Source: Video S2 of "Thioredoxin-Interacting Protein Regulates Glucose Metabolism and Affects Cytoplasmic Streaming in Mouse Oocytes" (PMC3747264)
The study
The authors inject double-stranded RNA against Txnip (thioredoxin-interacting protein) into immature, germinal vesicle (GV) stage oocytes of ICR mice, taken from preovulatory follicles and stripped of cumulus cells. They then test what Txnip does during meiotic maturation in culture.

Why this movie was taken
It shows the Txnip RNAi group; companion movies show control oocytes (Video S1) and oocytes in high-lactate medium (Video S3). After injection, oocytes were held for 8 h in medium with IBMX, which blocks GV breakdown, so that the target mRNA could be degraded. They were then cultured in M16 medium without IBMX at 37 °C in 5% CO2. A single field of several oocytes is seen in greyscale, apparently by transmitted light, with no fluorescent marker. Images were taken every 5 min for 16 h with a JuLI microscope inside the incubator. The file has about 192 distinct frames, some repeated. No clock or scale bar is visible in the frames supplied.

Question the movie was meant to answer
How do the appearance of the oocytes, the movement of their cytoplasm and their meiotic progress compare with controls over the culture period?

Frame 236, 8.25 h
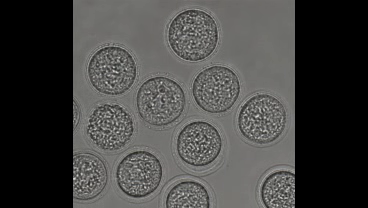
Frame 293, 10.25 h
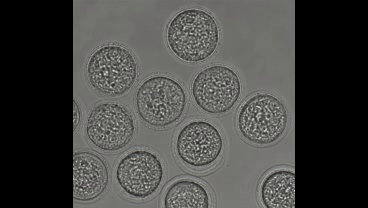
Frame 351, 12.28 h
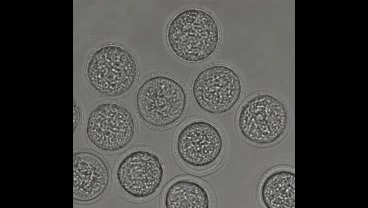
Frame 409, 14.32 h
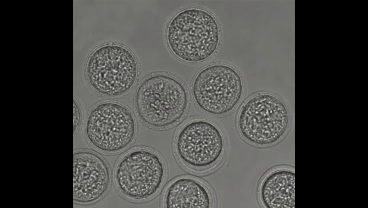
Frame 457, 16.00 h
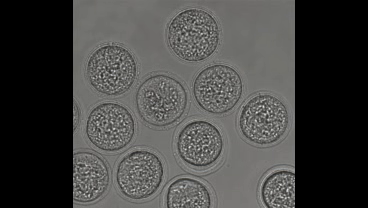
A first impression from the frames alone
A crescent-like cap with a dark edge, notch and inner line forms at one pole and persists, a possible abortive polar body or cortical cap. The close-ups show the upper margin becoming thicker and darker, with a smoother crescent beneath it, from roughly 9.6-10 h. It develops into a notch by about 12.3-14 h and is still there at 16 h while the rest of the outline partly smooths. Unlike the middle-left oocyte's all-round scalloping, this defect stays at one pole. The window overlaps or follows polar body extrusion in the control movie. In normal mouse oocytes a spindle near the cortex induces an actin cap there (established). A cap that forms without separating would place the block after spindle migration, at or near anaphase or cytokinesis (inference). The notes call this generic surface distortion. A fold seen edge-on is the main alternative.

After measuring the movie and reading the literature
Egg's dark edge cap: no polar body seen
In one treated mouse egg the shading of the rim shifts slightly inward near the top from about 10 hours, but the outer surface there stays smooth and the dark rim was present from the start, so nothing measured points to a failed attempt to form a polar body.

First, what could not be tested: this movie has no DNA, spindle or actin marker and one focal plane, so neither chromosomes under the rim nor a polar body directly above or below can be checked. The claim needs a new cap, at one pole, that deforms the surface. The last two could be tested and came out against it.

The subject is one oocyte out of eight measured. From about 10 h the darkest line of its upper rim shifts inward by 0.5-0.8 pixel and stays at nearly the same angle to the end. That part is real. It is not a notch in the surface. Two measures of the outer edge find nothing at that place, though both register the plain scalloping of two neighbours and stay flat in a smooth one. Shallow outline dips exist, at other angles.

Nor does a dark cap form. The upper rim is relatively darkest in the first hours, loses that excess just when the cap should appear, and regains part of it at the end. All seven neighbours have a relatively dark upper rim early and five keep it, which suggests an optical bias; against that, two nearly lose it and the control movie does not show it consistently. In the reader's favour, one 30-degree sector of rim thickened by 0.4 pixel at 10-12 h, then returned. The cytoplasm below is not smoother; the smooth sector lies to the left and was there before.

Control oocytes form bright-edged polar bodies between about 7.5 and 11.5 h, many after a visible one-sided flattening. No comparable compartment or bulge appears here, although weakly flattened controls overlap this oocyte in outline roughness. The published 16 h still of the same oocyte shows several rim steps and no separate compartment.

I considered wrinkling through shrinkage and drop it for this cell: it becomes rougher as it enlarges, unlike the neighbour that shrinks and scallops. The cause of the rim shift remains unknown.

A block after spindle migration also sits poorly with the paper's staining, where all three pictured knockdown oocytes lack a spindle; this oocyte was not stained. A chromatin-induced cortical domain without spindle is known in MII eggs, and spindle-less MI oocytes gave only small receding protrusions in 3 of 16, so it stays a remote option. The paper mentions no cap or notch.

Verdict: a sub-pixel rim-shading change in one oocyte on a pre-existing dark rim; the abortive polar body reading is not supported.

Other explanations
1. Abortive polar body or arrested anaphase cap, about 5%. FOR: fixed angle; onset near 10 h lies inside the control extrusion window (about 7.5-11.5 h). AGAINST: no protrusion, furrow or bright-edged compartment, and the outer edge at the spot is smooth. Visible one-sided flattening or bulging precedes extrusion in control oocytes viewed closely; their clipped outline sd is 0.39-1.35 px at 4.2 h and 0.62-1.55 px at frame 200 (7 h) in 6 oocytes, so controls overlap LL at the low end and some lack a strong sign early. RNAi oocytes stained in the paper have no spindle (3/3 pictured), but two of three chromosome masses look off-centre, and LL itself was not stained.
2. Spindle-free chromatin-induced cortical domain, about 5%. FOR: chromatin induces actin caps without a spindle in MII eggs; a rim-shading shift without outline change is at least compatible. AGAINST: no DNA or actin marker; the upper rim's relative darkness falls as the shift appears.
3. Pure focus or compression effect, about 8%. FOR: sub-pixel event in a compressed 368x208 video; coloured streaks in the Fig. 3B still. AGAINST: low-mid in the same frames stays flat (0.10-0.16 px), so it is not global, and it lasts 6 h.
4. A real fold or shrinkage wrinkle at this site, about 5%. AGAINST: smooth outer edge and the wrong sign of the radius relation.

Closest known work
Nearest: PMC6168559 (opened, passages): MI oocytes with cortical chromosomes but nocodazole-destroyed spindles form no sustained protrusion; 3/16 made small transient ones that receded. Same: a surface event without polar body when the spindle is absent (absence in LL is inferred from the paper's other oocytes). Differs: LL has no protrusion and a lasting rim-shading shift. PMC3179692 (opened, passages): chromatin or DNA beads induce actin caps independently of the spindle in MII eggs. PMC3690527 (opened, passages): polarized Cdc42/F-actin cap over chromosomes. PMC3878103 (opened, passages): paprotrain blocks polar body extrusion, arrest at MI or telophase I. PMC3747264: source, and the only Txnip oocyte paper one search returned. Left as new: nothing of biological weight, only an unexplained sub-pixel rim change in one oocyte.

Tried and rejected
My first draft called the feature a real outline notch from wrinkling with slight shrinkage; outer-edge tests and the radius-roughness correlation contradict both. Control contour run in a check used wrong centres and is discarded; a check still jumps to the zona, so only clipped values and images are used. S3 contours failed in most oocytes (unstable radius). Notch counts from the darkest line (7.4 at 14 h) overstate roughness: LL already had 3.1 at 3 h, as many as at 10-12 h. Granule-pattern correlation (0.67-0.77) did not set LL apart. The bottom-edge oocyte flattens at upper right late but is cut by the frame and was not measured.

